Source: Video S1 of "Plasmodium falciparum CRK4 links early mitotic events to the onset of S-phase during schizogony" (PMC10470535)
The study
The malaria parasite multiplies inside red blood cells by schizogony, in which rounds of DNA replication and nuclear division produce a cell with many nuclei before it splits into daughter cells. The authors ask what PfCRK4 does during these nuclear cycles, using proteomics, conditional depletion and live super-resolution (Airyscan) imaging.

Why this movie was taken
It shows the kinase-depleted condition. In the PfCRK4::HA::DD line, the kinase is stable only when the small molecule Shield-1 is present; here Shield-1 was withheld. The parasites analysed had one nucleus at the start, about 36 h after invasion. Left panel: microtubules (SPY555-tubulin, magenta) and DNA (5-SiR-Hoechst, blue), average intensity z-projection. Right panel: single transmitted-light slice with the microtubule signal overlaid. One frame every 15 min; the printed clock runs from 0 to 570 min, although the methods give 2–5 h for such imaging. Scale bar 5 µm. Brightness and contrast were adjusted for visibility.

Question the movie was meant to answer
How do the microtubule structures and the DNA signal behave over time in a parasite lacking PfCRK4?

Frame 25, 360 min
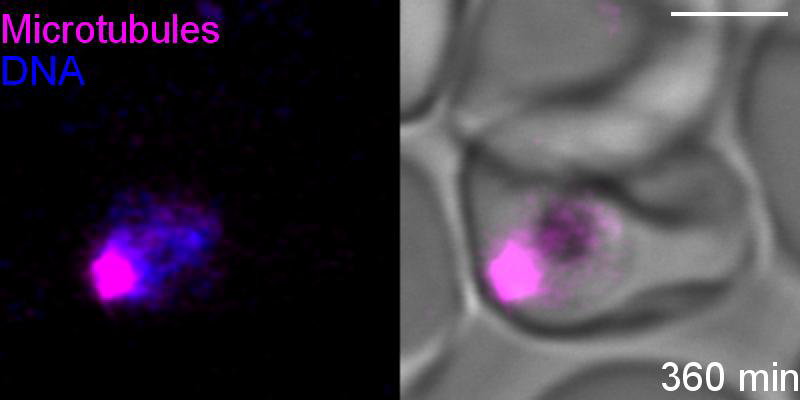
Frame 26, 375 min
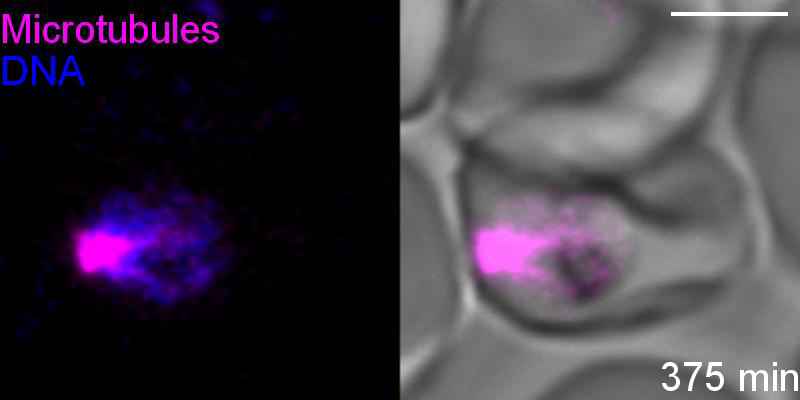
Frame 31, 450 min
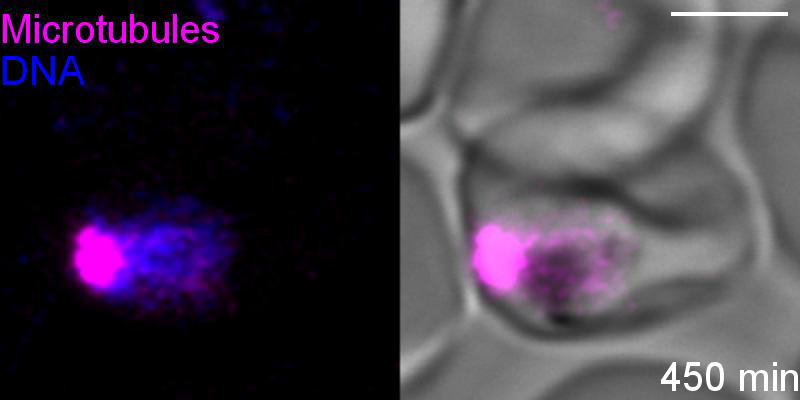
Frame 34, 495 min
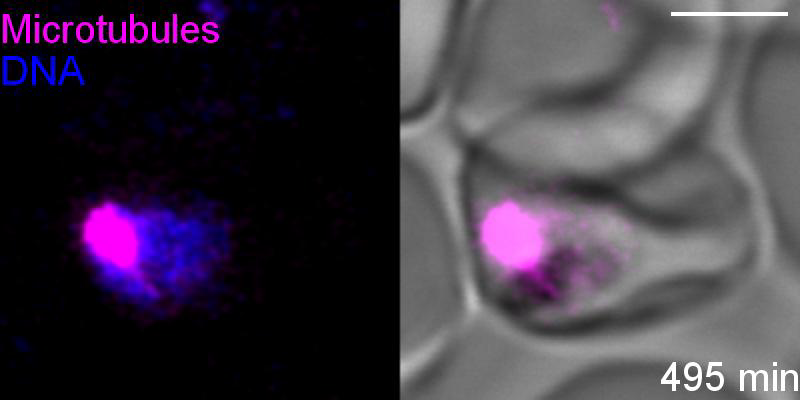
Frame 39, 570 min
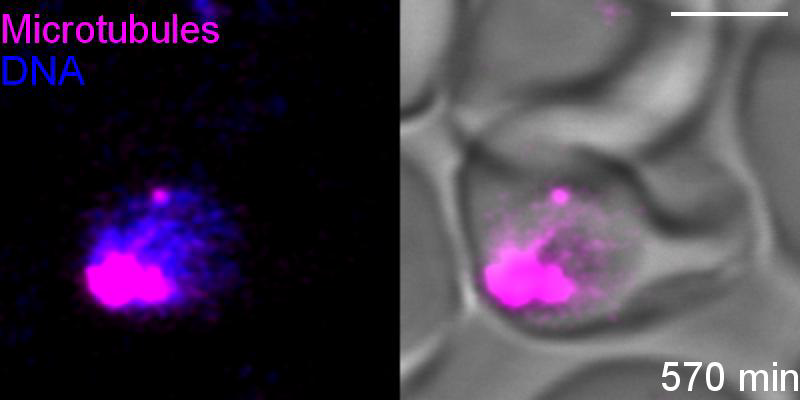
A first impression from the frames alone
A blocked nucleus keeps building microtubule polymer, faster after about 5 h. The pole body is a knob about 1 µm across for most of the first 4 h. It enlarges clearly from 330-345 min and ends as a lobed mass nearly 4 µm long, with no elongated spindle and no separated DNA. A simple arrest would be expected to hold the array at a steady size, so growth without division suggests that tubulin supply or nucleation keeps running on a cell-age clock while the nucleus does not advance. Alternatives are lost depolymerisation, repeated plaque duplication without separation, or polymer stabilised by the tubulin dye, since dyes of this family are taxane-type ligands. Display clipping exaggerates the size, but the enlarged body persists through later changes of view.

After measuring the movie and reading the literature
Undivided malaria nucleus keeps piling up microtubules
In one malaria parasite lacking the kinase PfCRK4, the microtubule clump at the pole of its undivided nucleus grew several-fold over 9.5 hours, while its DNA signal also crept up late, so the nucleus may have been slowly escaping its block and failing to divide rather than standing still.

What cannot be tested comes first: there is one depleted parasite, no second to repeat it, no centrin marker, no dye-free control and no unclipped data. The cause is therefore open.

A parasite entering schizogony first builds a hemispindle, a fan of microtubules from one nuclear pole. PfCRK4 is needed to turn it into a mitotic spindle and to start DNA replication. This movie follows one depleted parasite for 570 min, beyond the 2-5 h in Methods.

The observation holds in that cell. The pole body covers about 0.6 µm2 in the first hour, 1.2 at 240-300 min and 5.2 at 510-570 min, ending lobed and 3.6 x 2.2 µm. Haze elsewhere in the parasite stays at 31-36 and magenta outside it falls, so display gain is not the cause. Focus is steady and no frames repeat. 'Faster after 5 h' is true in absolute terms only; proportionally growth is steady with a jump near 315 min.

The interpretation is weaker. The DNA signal is 1.2x by 240-300 min, then turns upward at 345-405 min to 1.9x, after the tubulin rise, and still 1.85x with the body's surround excluded. A second tubulin punctum appears late. This fits slow slippage toward mitosis with failed extension. Against it: rays persist, blue outside the parasite also rises slightly, and depleted populations keep flat DNA content. Wild-type nuclei accumulate tubulin at the pole before extending, and live DNA dyes can inhibit mitosis. I favour slippage (45%) over true arrest with age-dependent tubulin supply (30%) and a mainly dye-driven mass (25%; a neighbouring spot did gain dye signal). Nothing here measures a clock.

Controls are single cells. The rescued cell (225 min) shows no sustained growth but ends too early. In the unperturbed cell tubulin signal also rises, about 9-fold, spread over up to six foci. Rising signal is thus ordinary; its staying at one pole is the difference. One aphidicolin-treated cell with CRK4 keeps a compact focus for 160 min, only a hint.

The paper shows what appears to be this cell in Fig 3C, but only to 120 min; Fig 3D scores 17 cells to about 4 h for hemispindle presence, not amount. Nearest is PfSlp knockdown, with excess nuclear microtubules and delayed extension. MCMBP loss enlarges arrays modestly; ARK1 loss reduces tubulin. What remains new is one long example under PfCRK4 depletion. Deciding test: raw 3D tubulin in many depleted parasites without DNA dye, plus unimaged fixed cells of the same age stained for centrin and tubulin.

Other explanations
(1) True arrest while tubulin supply or polymer rises with parasite age (reader's view), about 30%. For: total tubulin signal also rises in the 1 unperturbed cell; authors suggest concentration-driven self-assembly. Against: DNA-signal rise and second punctum; no measurement of supply or of a clock. (2) Mainly dye: progressive taxane-type probe binding/stabilisation or light stress, about 25%. For: a spot in a neighbouring cell goes from zero to visible (p99 0 -> about 43, near plateau after 420 min); paclitaxel gives large aberrant arrays in this line. Against: haze flat and outside signal falling; the S3 parasite divides over 700 min and 95% of 18 and 20 SPY555 control cells divide in PMC10180636, without DNA dye in S3. (3) Repeated plaque duplication without separation: lobes compatible, no centrin, cannot tell. (4) Clipping, gain or focus as sole cause: rejected. (5) Replication block alone: in Fig 4F, 1 aphidicolin-treated cell with CRK4 active keeps a compact focus from 300 to 460 min; other line and dye, suggestive only.

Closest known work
Nearest: PMC10180636 (opened), PfSlp knockdown: more intranuclear microtubules, mitotic spindle phase 307 vs 104-127 min, failed/delayed extension while DNA synthesis continues; suggests a delay at schizont entry could let tubulin accumulate. Same: tubulin excess without extension, same dyes. Differs: other protein, mitotic stage, amount not followed for hours in one undivided nucleus. What is left as new: one example of several-fold pole-body growth over 9.5 h under PfCRK4 depletion. PMC8473725 (opened): normal tubulin accumulation at the pole before extension; DNA-dye warning. PMC8620465 (opened): MCMBP knockdown, hemispindle branches about a third longer and mitotic spindles 23% larger by its own figures; modest enlargement, nuclei go on cycling. PMC12486103 (opened): ARK1 loss gives tubulin speckles or near loss, opposite direction. PMC11237077 (passages): disorganised spindles, no comparable growth in passages read. The 2017 PfCRK4 paper was not found in the open collection; the source cites it for large hemispindle-like structures, so a late mass there cannot be excluded.

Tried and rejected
Global gain/dye loading, defocus, repeated frames and pure clipping rejected as sole causes. A sharp onset at 5 h is not required. A check's duplicate check printed nothing; rerun in a check. The first punctum window was wrong; replaced by a check. DNA inside the saturated body cannot be read. Literature searches for an arrested Plasmodium nucleus with a growing pole mass, and for probe artefacts, gave no direct match.

